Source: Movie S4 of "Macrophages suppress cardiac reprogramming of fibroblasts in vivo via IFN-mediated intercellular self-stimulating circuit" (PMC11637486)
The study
The authors isolate fibroblasts from the infarcted area of adult mouse hearts six days after myocardial infarction and use lentiviruses to express Mef2c, Gata4 and Tbx5 (MGT, switched on by doxycycline), aiming to convert them into cardiomyocyte-like cells. They test how interferon signalling bears on this conversion, partly by knocking down the interferon receptor genes Ifnar1 or Ifnar2 with short hairpin RNAs.

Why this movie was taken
It is part of the functional examination of the cultured cells after 4 weeks of induction. Cells expressing MGT plus an Ifnar shRNA were loaded with the calcium dye Fluo-4 AM (green, brighter when calcium rises), washed and filmed live with a fluorescence microscope. Single panel, one colour. Movies S3 and S4 go with the same figure panel; the text does not say which knockdown each shows, so S4 may be Ifnar2, but this is unsure. Frame interval and duration are not given. Scale bar 50 µm.

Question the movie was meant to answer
Does the calcium signal in these cells change over time, and if so in which cells and with what pattern?

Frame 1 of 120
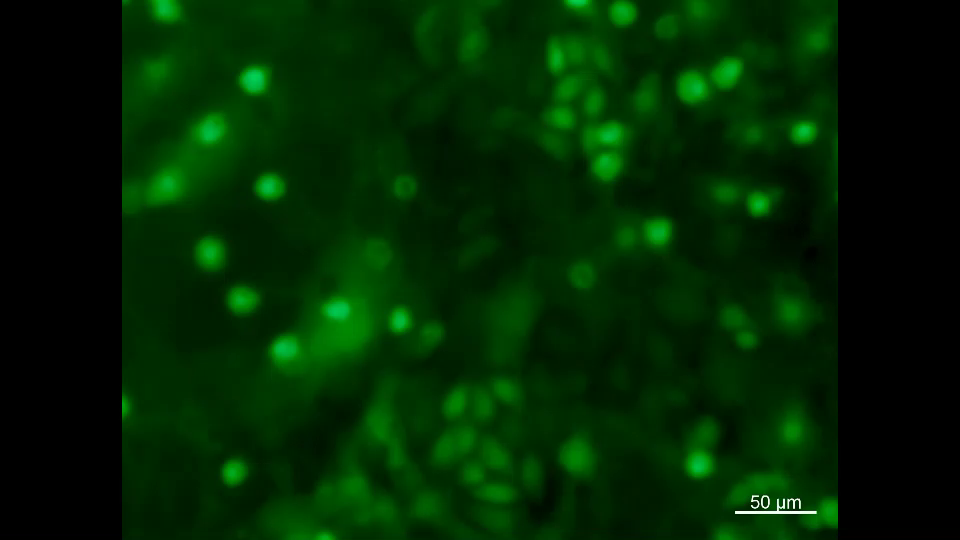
These are fibroblasts from infarcted mouse heart, four weeks into forced expression of Mef2c, Gata4 and Tbx5, with one interferon receptor subunit knocked down (possibly Ifnar2). The three factors push fibroblasts toward cardiac gene expression. Type I interferon normally signals through the IFNAR1/IFNAR2 pair to JAK-STAT, and the study asks how that pathway bears on the conversion. Fluo-4 tests one functional outcome: calcium handling. In mature cardiomyocytes, depolarisation opens L-type channels, the entering calcium triggers ryanodine receptors to empty the sarcoplasmic reticulum, and SERCA and the sodium-calcium exchanger then clear it, giving a fast rise and slower decay across the whole cell. A converted cell should approach that rhythm; an unconverted fibroblast would probably stay flat or show slow, irregular signals.

The culture is mixed. Compact round cells, about 13–16 µm across, give the strongest signal, groups of small oval bodies (cells or nuclei) are intermediate, and broad spread cells glow faintly, one of them more strongly beside two bright round cells. Because Fluo-4 brightness also depends on cell thickness and dye uptake, the round cells need not have high calcium; some may be loosely attached or stressed. A single frame cannot show which cells are cycling calcium; the dim ovals and spread cells, with more room to brighten, are the ones to watch.

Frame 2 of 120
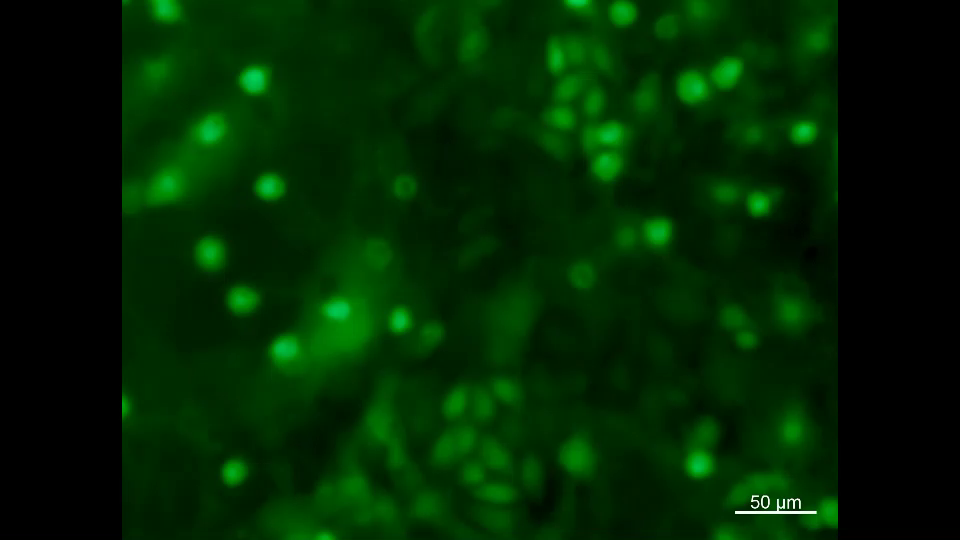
Nothing can be said yet about calcium cycling, because this second frame is the first recorded image held over. The unchanged Fluo-4 in the round cells, the oval clusters and the broad spread cell beside the two bright round cells is therefore no evidence of rest, and it does not exclude a cell on the upstroke of a transient.

The spread cell's stronger glow could be steady resting calcium, heavier dye loading or a moment within a cycle. A later image is needed to separate these. What would count is a change confined to one cell while its neighbours hold still, since bleaching, lamp drift or a focus shift should touch many cells at once.

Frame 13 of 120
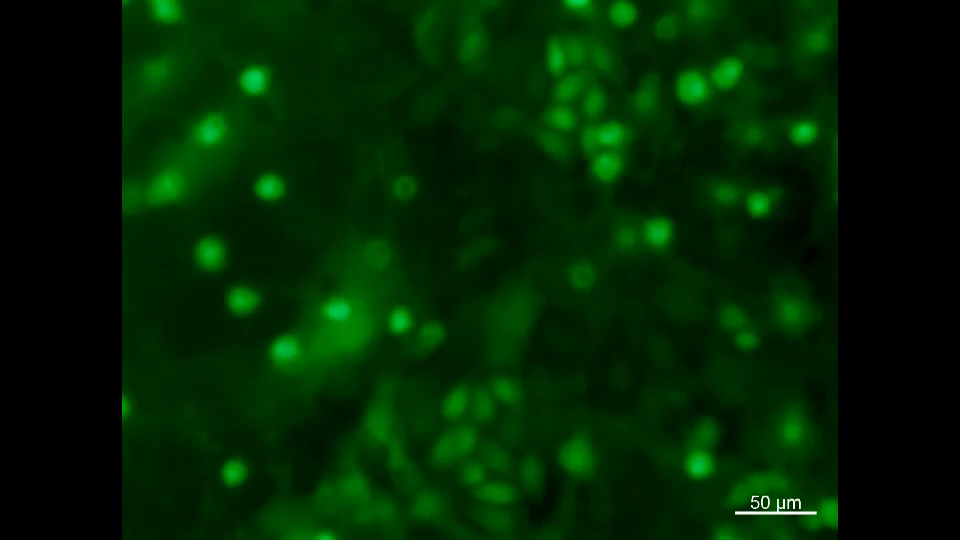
One small oval cell in the lower cluster has probably lowered its cytosolic calcium: its Fluo-4 signal held through frame 12, then fell by about a quarter in a single step at the end. The ovals touching it kept their brightness or rose slightly, and nothing moved, so the slight dimming of the field, a few per cent, cannot explain a loss confined to one body. This makes it more likely that these ovals are separate cells, or at least separate calcium compartments, than nuclei sharing one cytoplasm.

If this is the falling phase of a transient, SERCA and membrane extrusion through the sodium-calcium exchanger or calcium pumps would be clearing the ion, and the cell was already elevated when filming began. Dye leaking through a damaged membrane could look the same; a return of signal would argue against that. The broad spread cell and the round cells show no transient. The earlier steadiness carries little weight, because the picture was practically one image until frame 13.

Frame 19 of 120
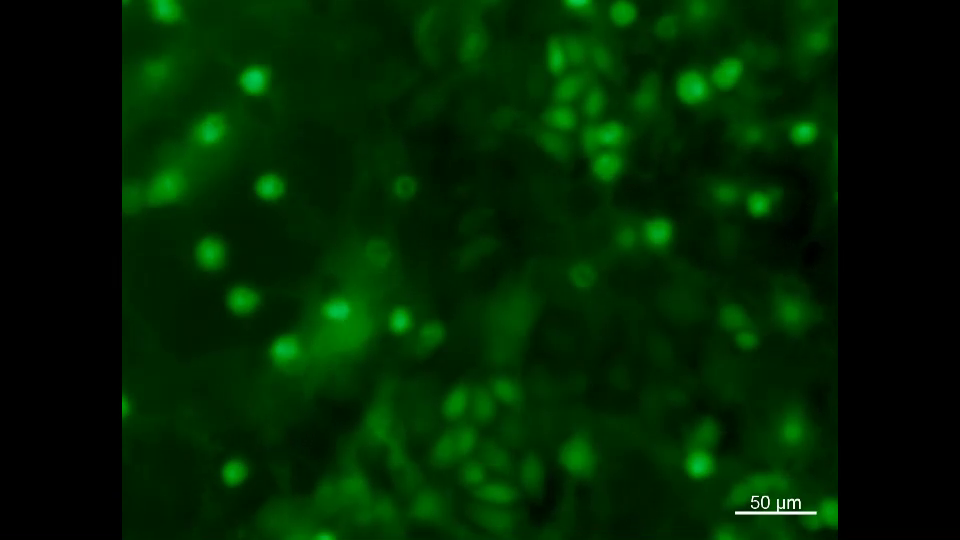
No cell shows a clear calcium transient across this step. The recording holds each image for six frames, so frames 13 and 19 are neighbouring samples and give a single comparison. The small oval that dimmed in the lower cluster has not recovered its signal, while the ovals around it stay close to their level.

The broad spread cell beside the two bright round cells and the round cells themselves dim by a few per cent, as most of the field does. A loss shared by separate cells fits bleaching or slow dye loss better than calcium clearance. The oval's earlier fall could still be a finished transient or a leaky membrane, so it cannot yet be called a beat.

Nothing resembles the repeated whole-cell release and reuptake expected of a well-converted cardiomyocyte-like cell. One pair of samples cannot exclude slow or infrequent cycling, or a transient that started and ended between them.

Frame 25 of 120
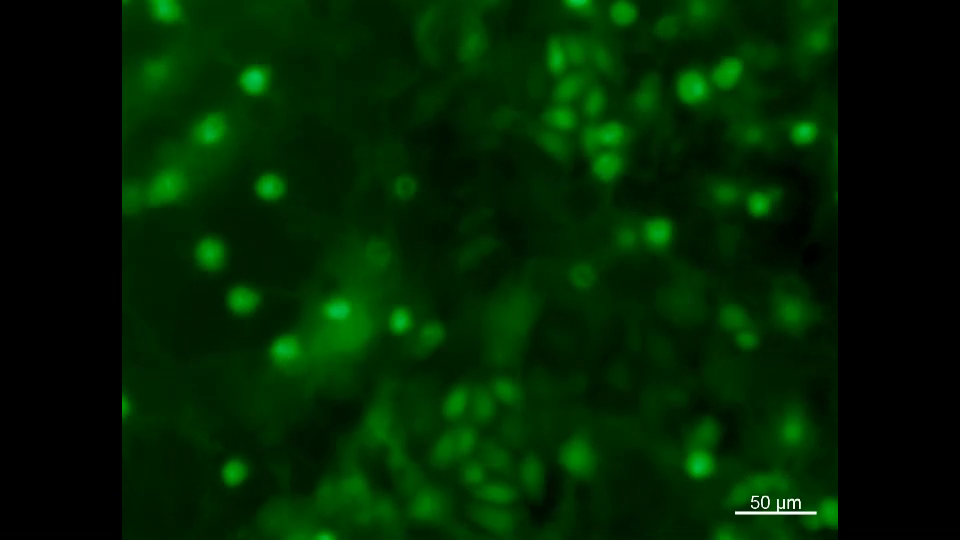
Two cells probably raise their calcium in this step. A cell in the packed group beside the lower oval cluster, on the side facing the bright spread cell, gains about a sixth in Fluo-4 signal. A broad faint cell lying between the bright cell with its dim partner and a small compact pair brightens by a similar fraction over its whole body. An oval at the base of the lower cluster rises less. Most of the field dims slightly, so a lamp change cannot explain rises confined to separate cells.

Channel entry or store release briefly outpacing the pumps would do this; one new image cannot show whether they fall again. The broad cell is of interest because its rise fills a spread cytoplasm, as a converted cell's transient should, though fibroblasts can also raise calcium.

The small oval that dimmed earlier shows no recovery. Most of its neighbours do not join in, so there is no sign of a beat shared through gap junctions.

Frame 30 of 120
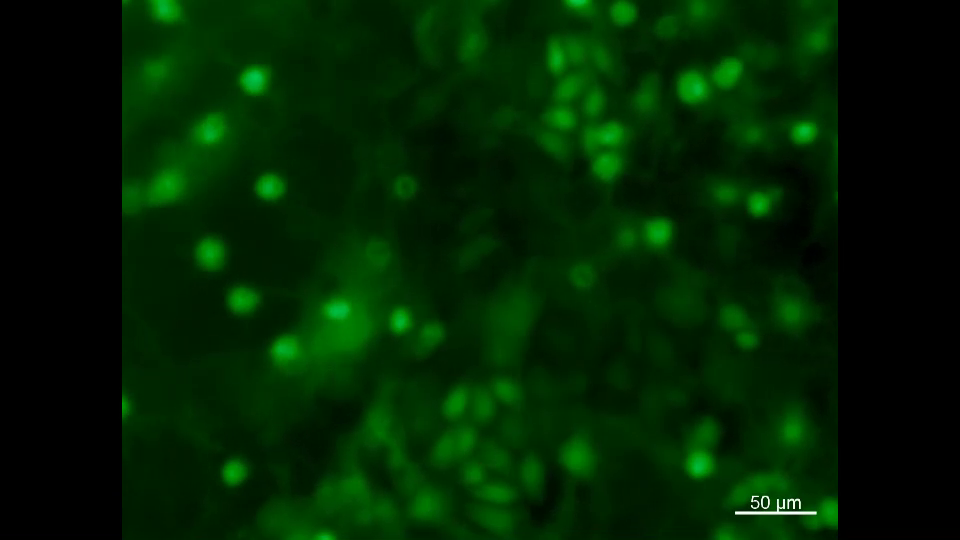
The cells cannot be judged quiet over this stretch, because frames 25 to 30 hold one recorded image. The cell beside the lower oval cluster and the broad faint cell look raised throughout only because no new sample arrives, and the small oval that dimmed has likewise had no chance to recover.

A few small round bodies between the clusters have a faint rim around a dimmer or equally dim centre. They could be dying cells that have lost most of their cytosolic dye, or cells with dye trapped in peripheral membranes or compartments. Either way, a dim body here need not be a healthy cell at low calcium, so the lost oval signal remains ambiguous. The next image decides whether the two risen cells were at the peak of a transient or have moved to a higher resting level.

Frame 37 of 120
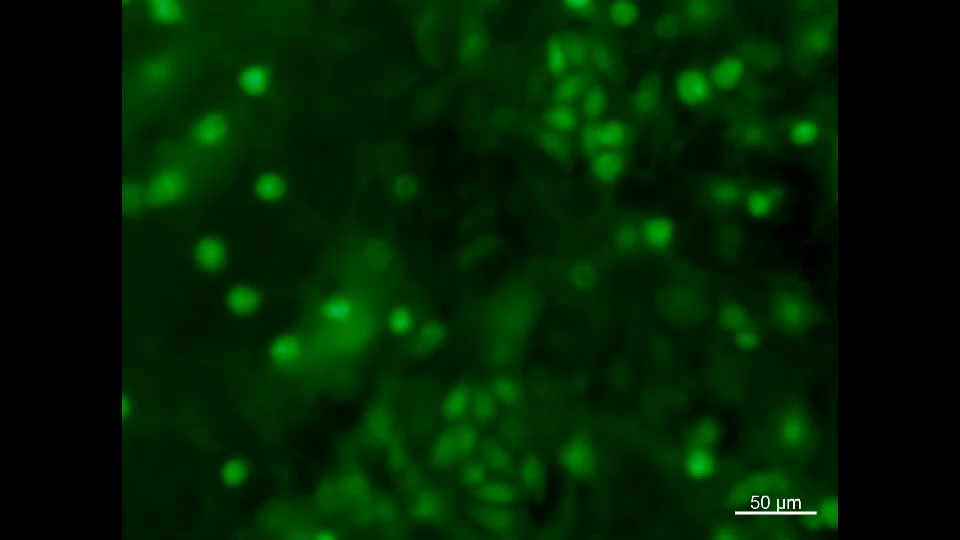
Several cells fire a brief calcium transient here, seen in the single image held over frames 31 to 36. The strongest is a dim oval at the outer edge of the upper cluster, on the side away from the bright cell with its dim partner: its Fluo-4 signal rises by about half and is nearly back at frame 37. An oval at the edge of the lower cluster gains about a fifth and returns. A faint elongated cell between the clusters and a small dim cell beside the upper cluster do the same more weakly. Stationary neighbours argue against focus or lamp changes.

Store release, membrane entry or both would raise calcium, and pumps and exchangers then clear it within one sampling step. The broad faint cell falls as these rise, then brightens again at frame 37, so it has risen twice. The lower oval that had dimmed regains part of its signal and keeps it, which weakens a simple leak.

Four scattered cells rising in one image could be chance, since touching ovals mostly did not follow. The sampling is too coarse to show the shape of a beat.

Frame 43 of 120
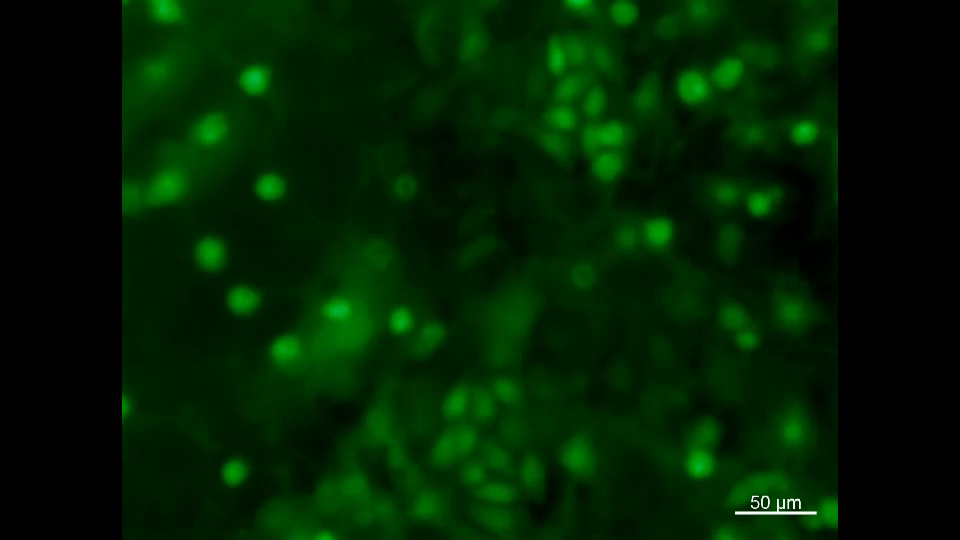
Two dim cells probably change their calcium in opposite directions at frame 43. A small upright oval, below a pair of compact cells, brightens by about a third into a clear outline. The broad faint cell below and to one side of it falls back to the level it held between its earlier rises, ending its second transient.

The brighter compact cells nearby hold their position and only fade slightly with the field, so a lamp or focus change is unlikely to explain opposite shifts in two cells. The oval's rise probably marks channel entry or store release outpacing the pumps; whether it falls again will show if it is a transient. The broad cell has now risen at frames 25 and 37 with a return after each, which is repeated release and clearance. That makes it a better candidate for cardiomyocyte-like handling than the bright round cells, but two rises do not establish a rhythm.

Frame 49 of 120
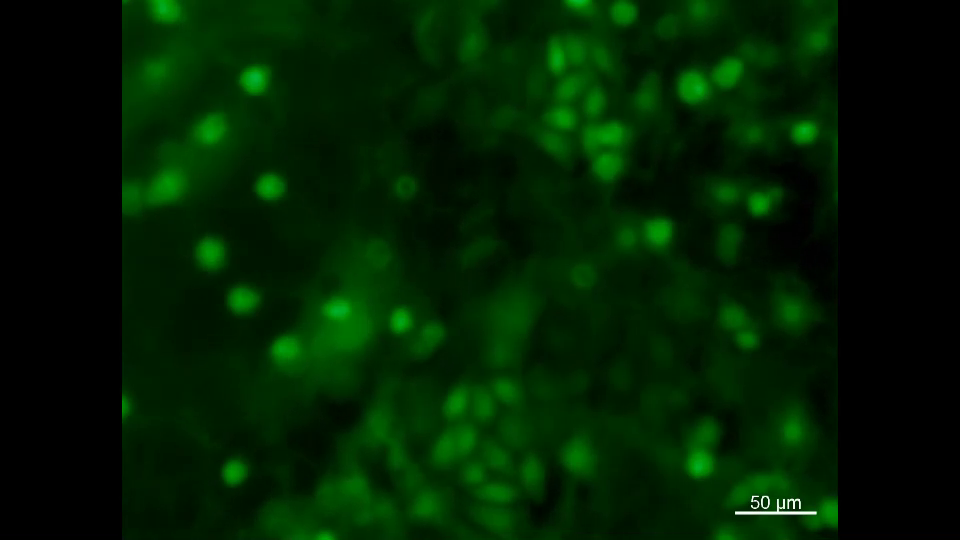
The small upright oval keeps its calcium raised and even edges higher by frame 49. Its signal has now outlasted a sampling step, whereas the edge cell of the upper cluster rose and recovered between neighbouring images. Continued entry or store leak against slower pumping could hold it there, so it lacks the prompt clearance by SERCA and the sodium-calcium exchanger that ends a cardiomyocyte beat.

A small dim cell beside the upper cluster, one that rose weakly before, brightens by about a quarter. A patch among the spread cells near the bright round cells at the field's corner also rises slightly. A dim body in the lower cluster is climbing more gradually. Separate cells are therefore still releasing or admitting calcium at different times.

The broad faint cell stays at its lower level, which fits a pause after its two rises. The upper-cluster edge cell does not fire in this image.

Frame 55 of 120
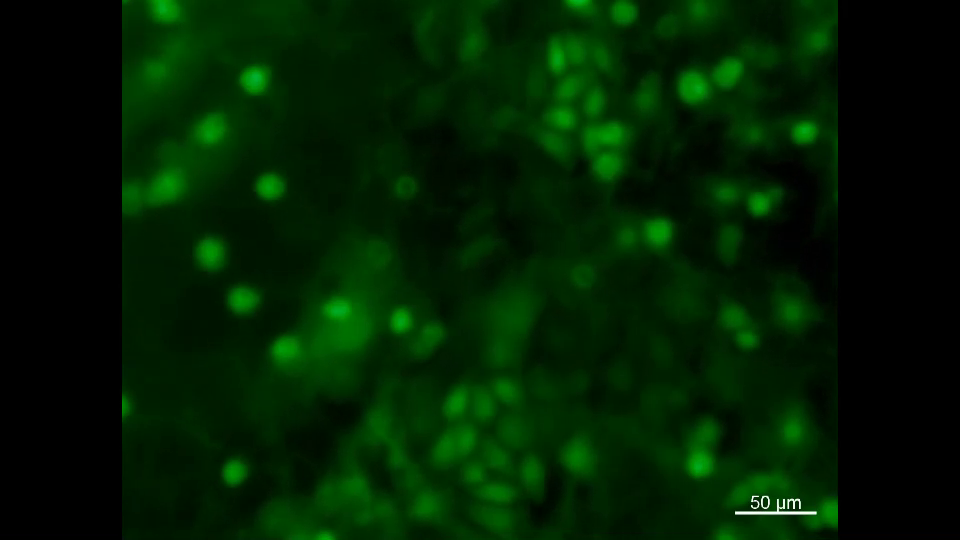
A broad faint cell at the corner of the field, beyond the bright round cells, probably raises its calcium at frame 55, gaining about a fifth in Fluo-4 signal. The small dim cell beside the upper cluster falls back to its earlier level, completing a brief transient. The dim body in the lower cluster climbs further. Channel entry or store release followed by pumping would explain these changes, which again occur in separate cells.

The small upright oval stays raised, only slightly below its peak. Its decay is therefore much slower than that of the cells that recover between neighbouring images.

The bright round cells have lost roughly 15% of their signal since filming began, along with most of the field. Bleaching or dye loss is therefore appreciable, and a small fall shared by many cells should not be read as calcium clearance. Nearly halfway through, activity is sparse and scattered but not absent, and the broad faint cell is still the clearest repeat.

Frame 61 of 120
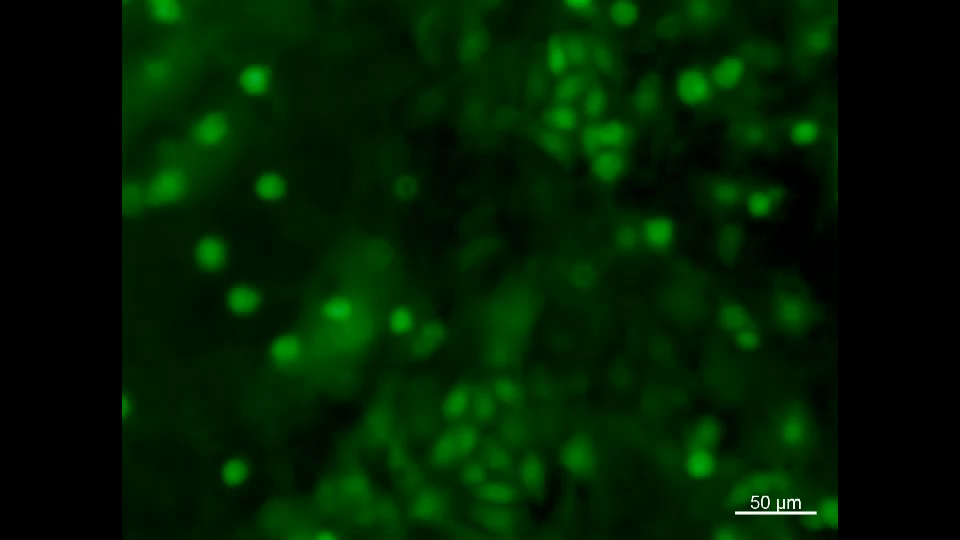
A faint cell beside the upper oval cluster, just beyond the edge cell that spiked, raises its calcium at frame 61 and gains nearly a third in Fluo-4 signal. In the same step the broad faint cell at the corner of the field returns close to its earlier level, completing its transient. These changes are confined to single cells and go opposite ways, so store release or channel entry in one and pumping in the other explain them better than a change of lamp or focus.

The small upright oval loses about half of its extra signal. That is the first clear sign of clearance, and it favours a slow transient over a new steady level.

Several unconnected faint bodies, including the rimmed ones, soften a little together. A shared change of that kind is more likely bleaching or a step in image recording than calcium clearance. Halfway through, calcium still moves in one or two cells at a time, without spreading to touching neighbours.

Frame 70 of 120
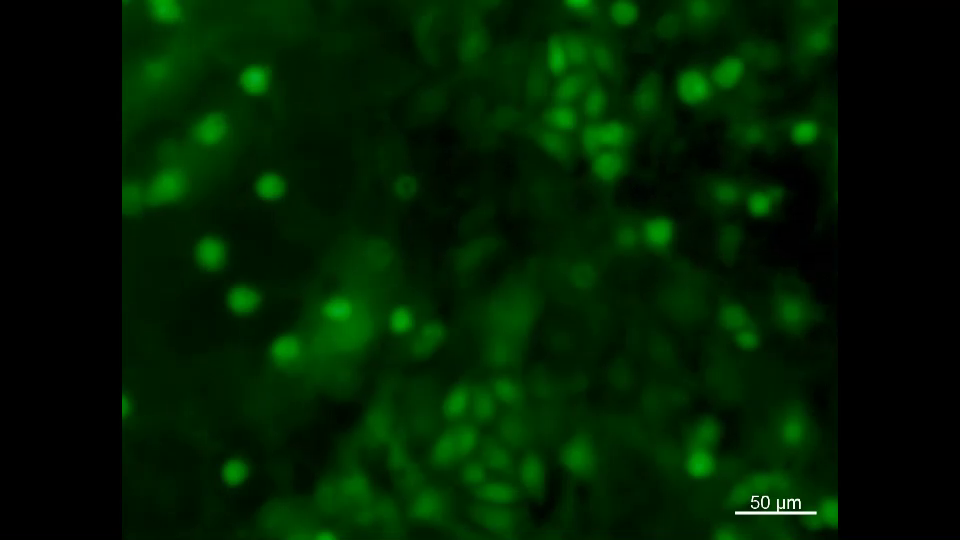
One cell completes a transient and another begins one within this interval. The faint cell beside the upper cluster drops back to its starting level at frame 67, so its pumps and exchangers cleared the extra calcium within one sampling step. In the same image the faint elongated cell between the clusters brightens by nearly a fifth and stays up through frame 70. It rose once before, at frame 31, so this is its second rise.

A cell that fires, rests and fires again can release or admit calcium and restore it, which speaks against damage. It does not mark the cell as cardiac. Oscillations in cultured human cardiac fibroblasts depend on IP3 receptors and do not respond to ryanodine or caffeine [PMC6956282], so a caffeine challenge would help separate the two.

The small upright oval continues to fade, as a slow calcium decay should. The upper-cluster edge cell does not fire again here, and the broad faint cell stays at its low level.

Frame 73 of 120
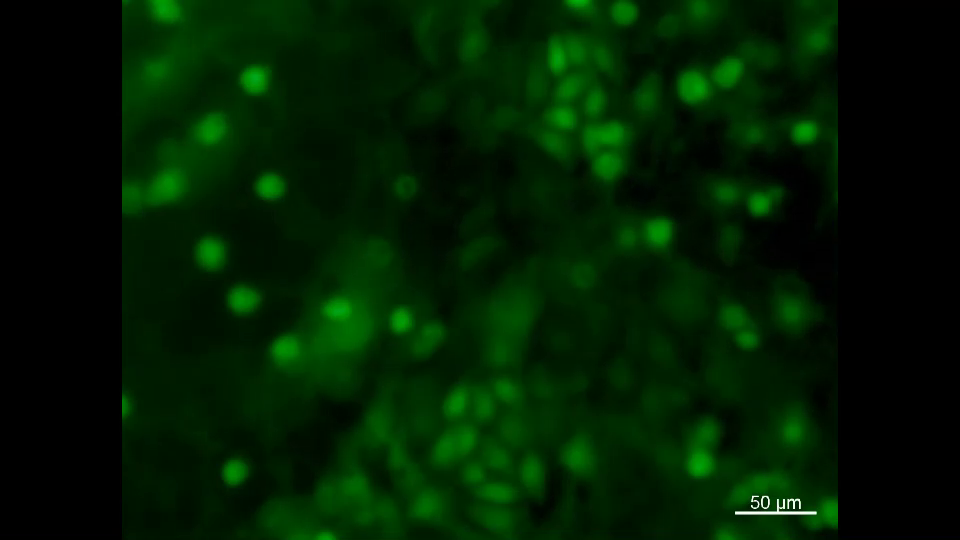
The faint elongated cell between the clusters ends its second transient: its Fluo-4 signal falls by about a sixth at frame 73, back to where it was before the rise. The surrounding field dims by only a couple of per cent, so clearance by pumps and exchangers explains this better than a recording step. As at its first rise, it goes up in one image and is down in the next.

No cell starts a clear transient in this step. The small upright oval is a little fainter again and is nearing its starting level. The upper-cluster edge cell, the broad faint cell, the compact cells of the upper cluster and the bright cell with its dim partner show no transient.

The elongated cell and the broad faint cell have each now risen and recovered twice. The two do not rise together, and the intervals cannot yet be called regular. Independent release or channel opening remains more likely than a shared pacemaker.

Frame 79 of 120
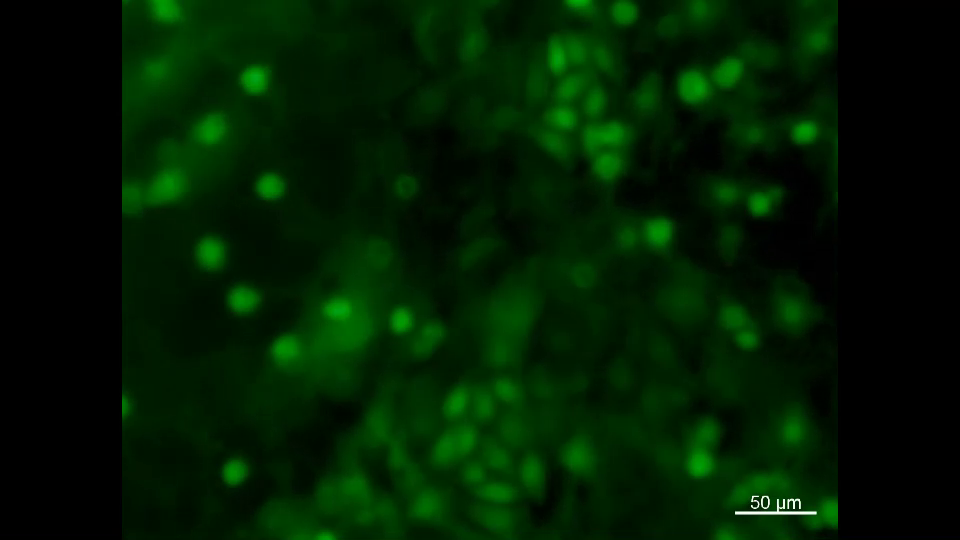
The broad faint cell raises its calcium for a third time. Its Fluo-4 signal gains about an eighth across the whole body at frame 79 while the field around it fades slightly, and its earlier rises at frames 25 and 37 had the same extent. Two rises close together and then a long gap do not make a steady rhythm at this sampling, but they do show a cell that repeatedly releases or admits calcium and clears it.

The small upright oval is now close to its starting level, so its rise was a completed slow transient: up within one sampling step, high for three images and then declining over several. Clearance in that cell is far slower than in those that recover between neighbouring images, possibly because entry continued or pumping was weak.

No other cell fires clearly. The broad spread cell beside the two bright round cells dims slightly with the field, which fits bleaching better than calcium clearance.

